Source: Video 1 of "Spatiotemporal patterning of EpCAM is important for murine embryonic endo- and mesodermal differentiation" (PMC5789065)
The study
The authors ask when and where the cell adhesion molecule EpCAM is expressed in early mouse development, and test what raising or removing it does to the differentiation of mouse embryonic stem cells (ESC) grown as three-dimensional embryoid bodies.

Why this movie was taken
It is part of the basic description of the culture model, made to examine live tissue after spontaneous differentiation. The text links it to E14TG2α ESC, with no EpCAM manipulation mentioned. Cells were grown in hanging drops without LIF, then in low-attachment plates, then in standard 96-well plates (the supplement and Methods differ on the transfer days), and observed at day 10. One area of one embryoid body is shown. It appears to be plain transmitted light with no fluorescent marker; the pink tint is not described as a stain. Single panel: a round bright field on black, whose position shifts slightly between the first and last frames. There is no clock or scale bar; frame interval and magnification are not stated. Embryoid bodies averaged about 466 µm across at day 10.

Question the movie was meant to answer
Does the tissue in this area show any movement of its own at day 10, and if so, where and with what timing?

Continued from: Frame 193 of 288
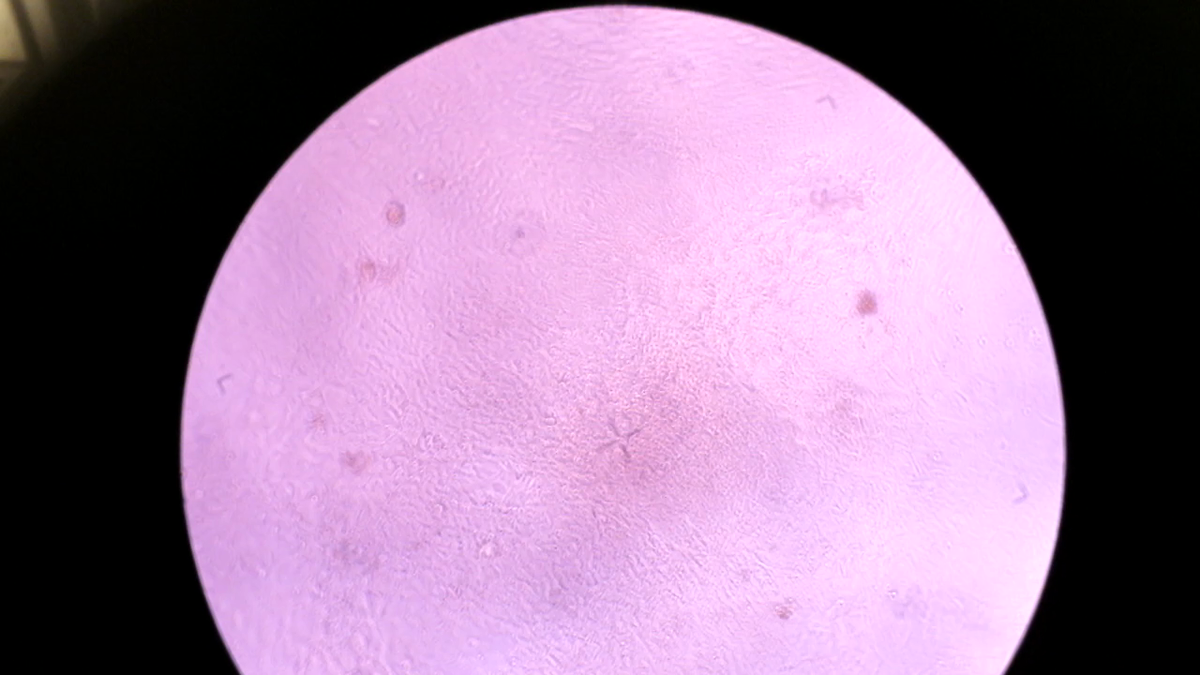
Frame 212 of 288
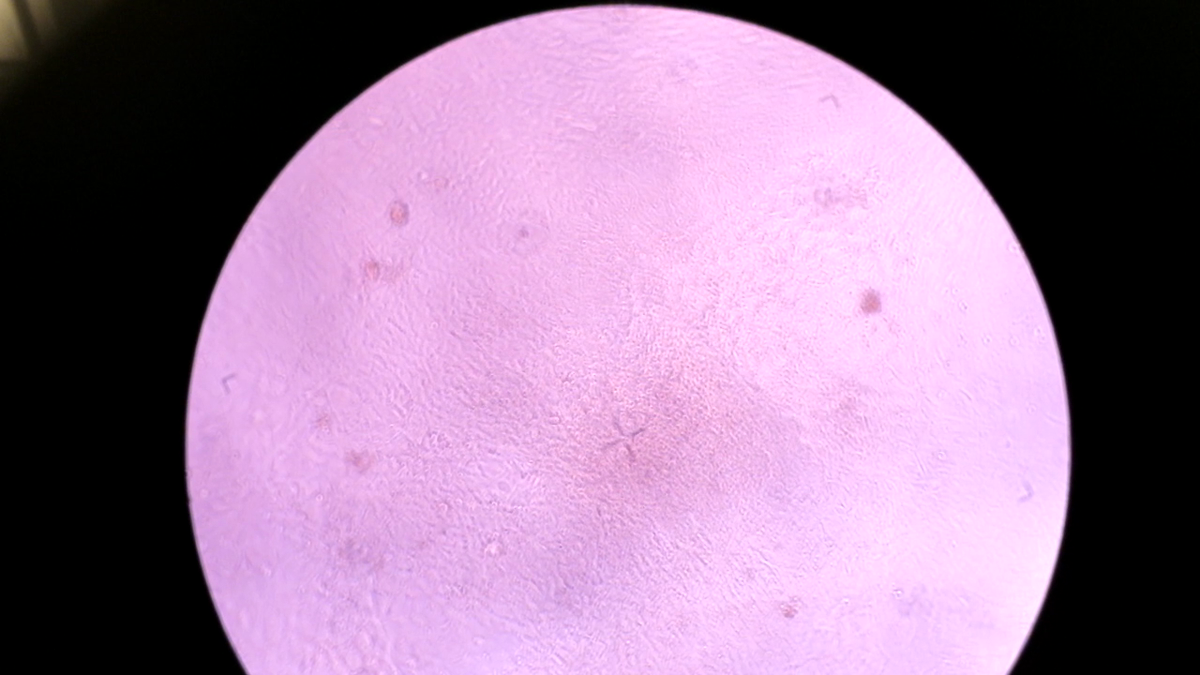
The dense core contracts for the ninth time at frames 205 to 206, as predicted. Its centre and the adjoining patch begin to shorten around frames 203 to 204, are dark and compact at 205 and 206, and the centre is back near its resting look by 209. The beats still average about 25 frames apart, so the presumed pacemaker is neither speeding up nor tiring.

This beat shows its timing closely. The centre shortens within about two frames and takes about twice as long to relax. The adjoining patch follows by a fraction of a frame, so the centre probably leads slightly. The core's far flank comes last: it is darkest at frame 208, still shortened at 209 and relaxed at 212. If these are cardiomyocytes, an action potential probably spreads through the coupled cells and triggers calcium release in each, and slower calcium uptake ends the shortening. Later excitation or slower kinetics in the flank would both give this order.

Tissue around the core is pulled inward and stretched, while the large dark body in the thin sheet keeps its place, which supports local pulling that fades outward. The next beat should come near frame 230.

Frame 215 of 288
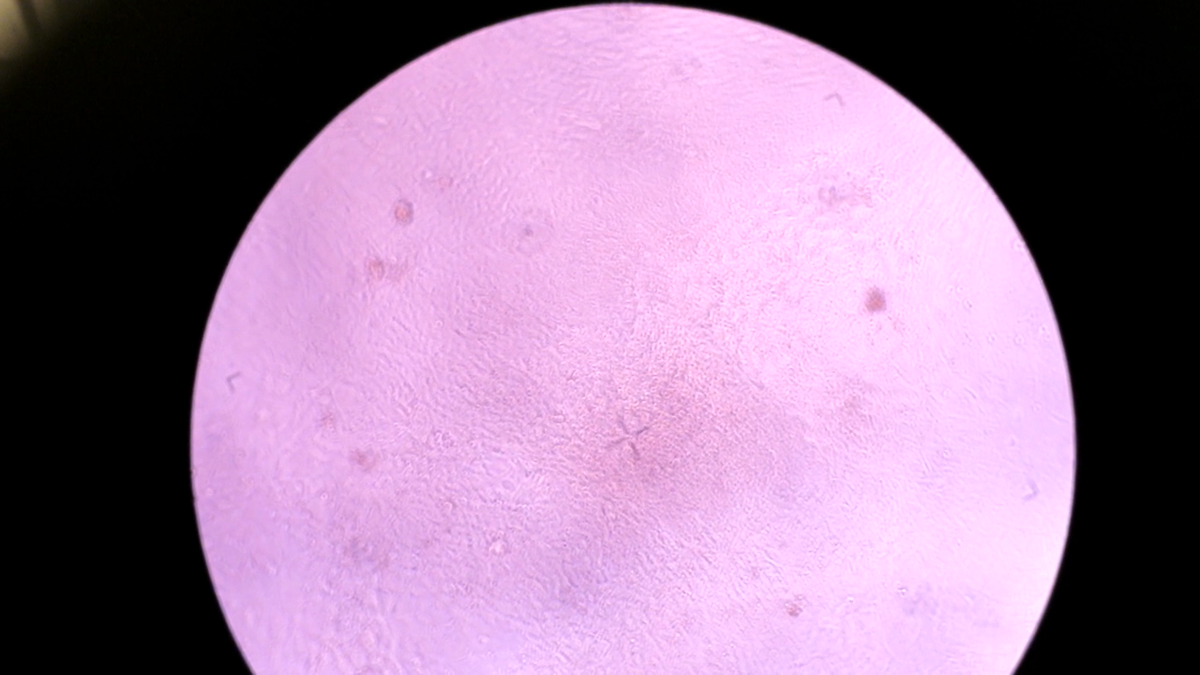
The dense core stays relaxed after the beat at frame 206. Its centre and the adjoining patch keep their resting look in every frame from 212 to 215, and no second shortening follows. The dark bodies, the core's texture, the fixed optical marks and the field edge all move sideways by about the same small amount, so the camera view shifted and the cells kept their spacing.

The absence of an immediate after-beat fits orderly calcium handling. In cardiomyocytes, overloaded stores can leak calcium spontaneously soon after a beat and sometimes trigger an extra one; nothing of that kind is visible here, although a calcium leak too weak to shorten the tissue would be missed. The core is now about a third of the way through its usual 25-frame cycle, so this rest is expected and does not test the rhythm further. The next beat is still due near frame 231.

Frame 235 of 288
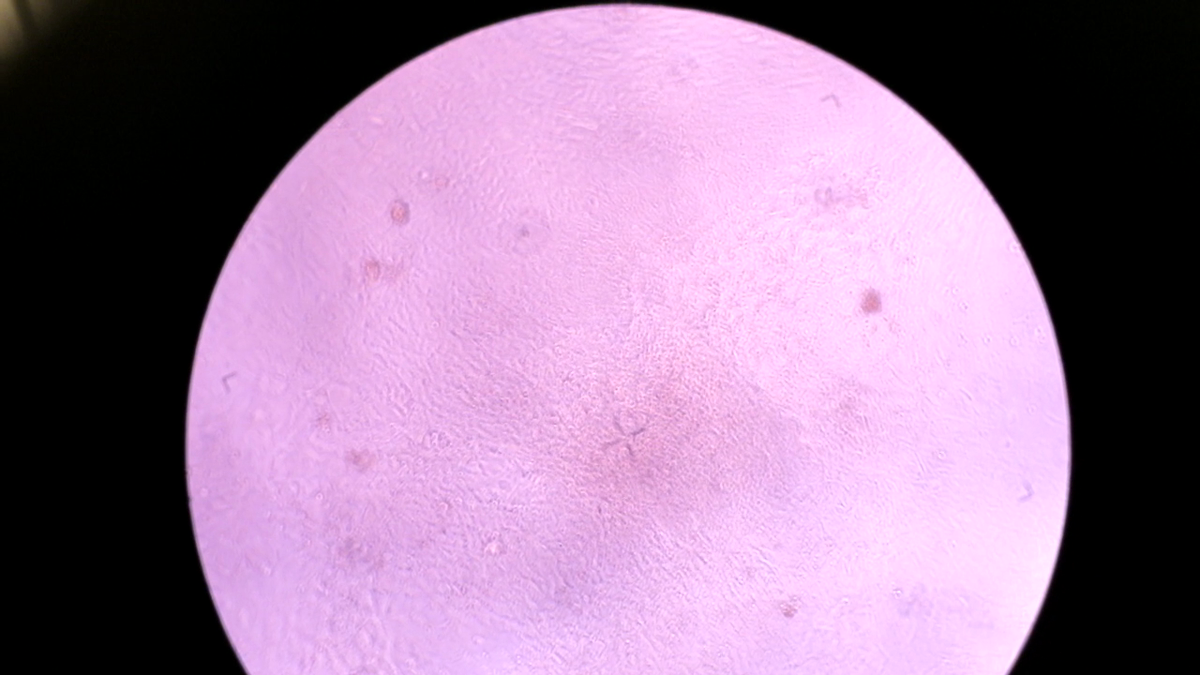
The dense core contracts for the tenth time, close to the predicted time. Its centre and the adjoining patch stay pale from frame 215 to 227. At 228 the contraction is just beginning: the core's fine texture smears while the outgrowth stays sharp, so the cells there are moving fast enough to blur within one frame. The centre is most compact at 230, already fading at 232 and relaxed by 234, while the core's far flank peaks near 233 and has nearly relaxed by 235 to 236. The ten beats average 25 frames apart, and the same area responds, so neither the rhythm nor the contractile tissue has visibly changed.

Nothing in the described culture paces this tissue, so the rhythm probably arises within it. Cardiomyocytes derived from mouse embryonic stem cells have little of the inward-rectifier potassium current that stabilises resting voltage in adult ventricle [PMC4575154], and many carry the HCN "funny" current, so they can drift to threshold unaided. That mechanism is not visible here.

Small bodies beside the core are tugged slightly inward and the large dark body in the thin outgrowth hardly moves, so pulling still fades before reaching it. The next beat is due near frame 255.

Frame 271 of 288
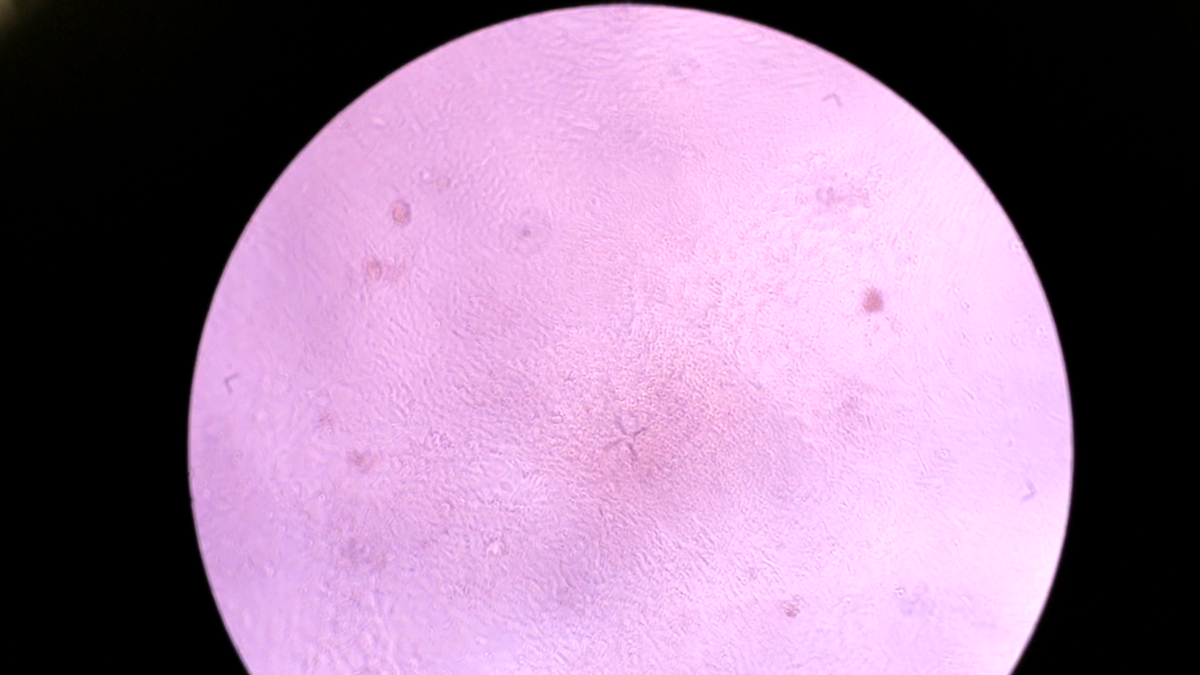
The dense core contracts for the eleventh time, on schedule. Its centre and the adjoining patch are pale at frames 241 and 247, begin to shorten at 252, are darker and more compact at 253 and most contracted near 254, and are back to their resting look by 259, where they stay through 271.

The peak comes 24 frames after the previous one at frame 230, so this cycle is of normal length; the average since frame 7 is still about 25. In known pacemaker cells, chance variation in channel opening and in calcium release from stores shifts the moment of threshold, yet here successive cycles differ by no more than about a frame or two. One site or a tightly coupled group of cells probably sets the pace each time.

The core's far flank again shortens last, near frame 257, when the centre has relaxed. The tissue just outside the core is stretched as it is drawn inward, while the large dark body in the outgrowth beyond moves almost only with the field, again placing the pull locally. The next beat should come around frame 279.

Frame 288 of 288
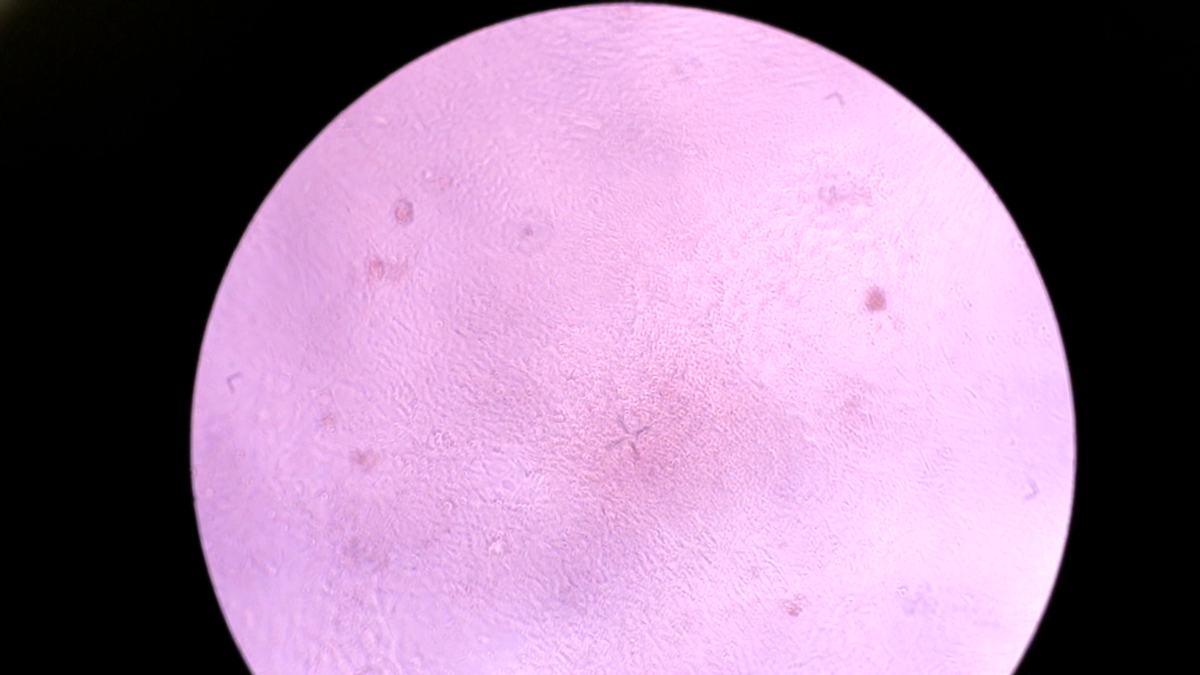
The dense core contracts for the twelfth time, on schedule. Its centre and the adjoining patch rest at frames 271 to 276, begin to shorten at 277, where the core's texture smears while the outgrowth stays sharp, are dark and compact together at 279, have mostly relaxed by 282, and are at rest through 288. The core's far flank is most shortened at 282, just as the centre finishes. Shortening in the centre thus develops within about two frames and reverses over the next three or four, as expected if an action potential spreads through coupled cells, triggers calcium release and is followed by calcium uptake.

The 25-frame gap since the peak at frame 254 shows no acceleration, and the centre again shrinks by about a tenth of its area, so the beat is not weakening. The bordering tissue is stretched inward at 279, while the large dark body in the outgrowth nearly keeps its place.

Over the whole movie, this area shows movement of its own: local, reversible and regular, best explained by spontaneously beating cardiomyocytes. That identity, the electrical coupling within the area and any role of EpCAM remain untested here, and the beating rate is unknown without a frame interval.

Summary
Embryonic stem cells without LIF differentiate as an embryoid body; here it has attached and spread, leaving a dense core beside a thin outgrowth. Part of the core contracts repeatedly: its centre and an adjoining patch darken and compact, then return to a pale resting state. Twelve contractions peak near frames 7, 32, 58, 82, 107, 131, 156, 180, 205, 230, 254 and 279, always 24 to 26 frames apart (mean 24.7). Each takes about eight frames, so the tissue rests for about two thirds of the cycle. The centre shortens first and within about two frames, losing about a tenth of its area; the adjoining patch follows by a fraction of a frame, and the core's far flank peaks about three frames after the centre, when the centre is letting go.

Spontaneously active cardiomyocytes best explain this. In such cells, pacemaker depolarisation triggers calcium release, myosin shortens immature sarcomeres, and calcium removal allows relaxation. None of these steps is visible here. Tissue just outside the contracting area is stretched as it is pulled inward, small bodies nearby are tugged slightly, and the large dark body farther out hardly moves. Beat strength stays the same throughout and the core looks similar at rest in frames 1, 53, 121, 215 and 288, so there is neither fatigue nor obvious lasting contracture.

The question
Yes, this tissue moves on its own. The movie clearly shows repeated local movement in the core's centre, the adjoining patch and the core's far flank, with passive stretching of the tissue around them. Frames 203–212, 226–237 and 274–288 show it best, each running from rest through contraction to relaxation; frames 37–53 show a long rest. Whole-field drift, as between frames 50 and 53, shifts tissue and optical marks together and cannot explain local, reversible compaction.

Timing is answered only partly. The period is 24.7 frames and very regular, but without a frame interval it gives no beating rate or conduction speed. The source describes the area as contracting cardiomyocytes, but no marker in this movie shows that, and one area cannot tell how common such movement is.

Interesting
First, the contraction has an order: centre, then adjoining patch, with the far flank last, in every beat. Excitation may spread through gap junctions from a pacemaker near the centre, or the flank's cells may simply contract and relax more slowly. I am confident of the order, not of its cause. Fast calcium or voltage imaging with a gap-junction blocker, or a laser cut across the core, could separate these.

Second, the adjoining patch shrinks by about 7 to 8 percent in area, whereas the rim outside the contracting area stretches by about 2 to 4 percent. The patch therefore probably shortens actively and the rim is pulled. The pull fades over a short distance, perhaps because adhesion and slack in the sheet absorb it; I am less sure of that. Traction-force microscopy, then troponin staining of the same area, would test both points.

Third, the rhythm is steady: successive beats differ by no more than about two frames, and none is skipped or added. One dominant pacemaker site would explain this. A longer recording at a known frame rate would measure the true variability, and HCN or ryanodine-receptor blockers could probe its source.

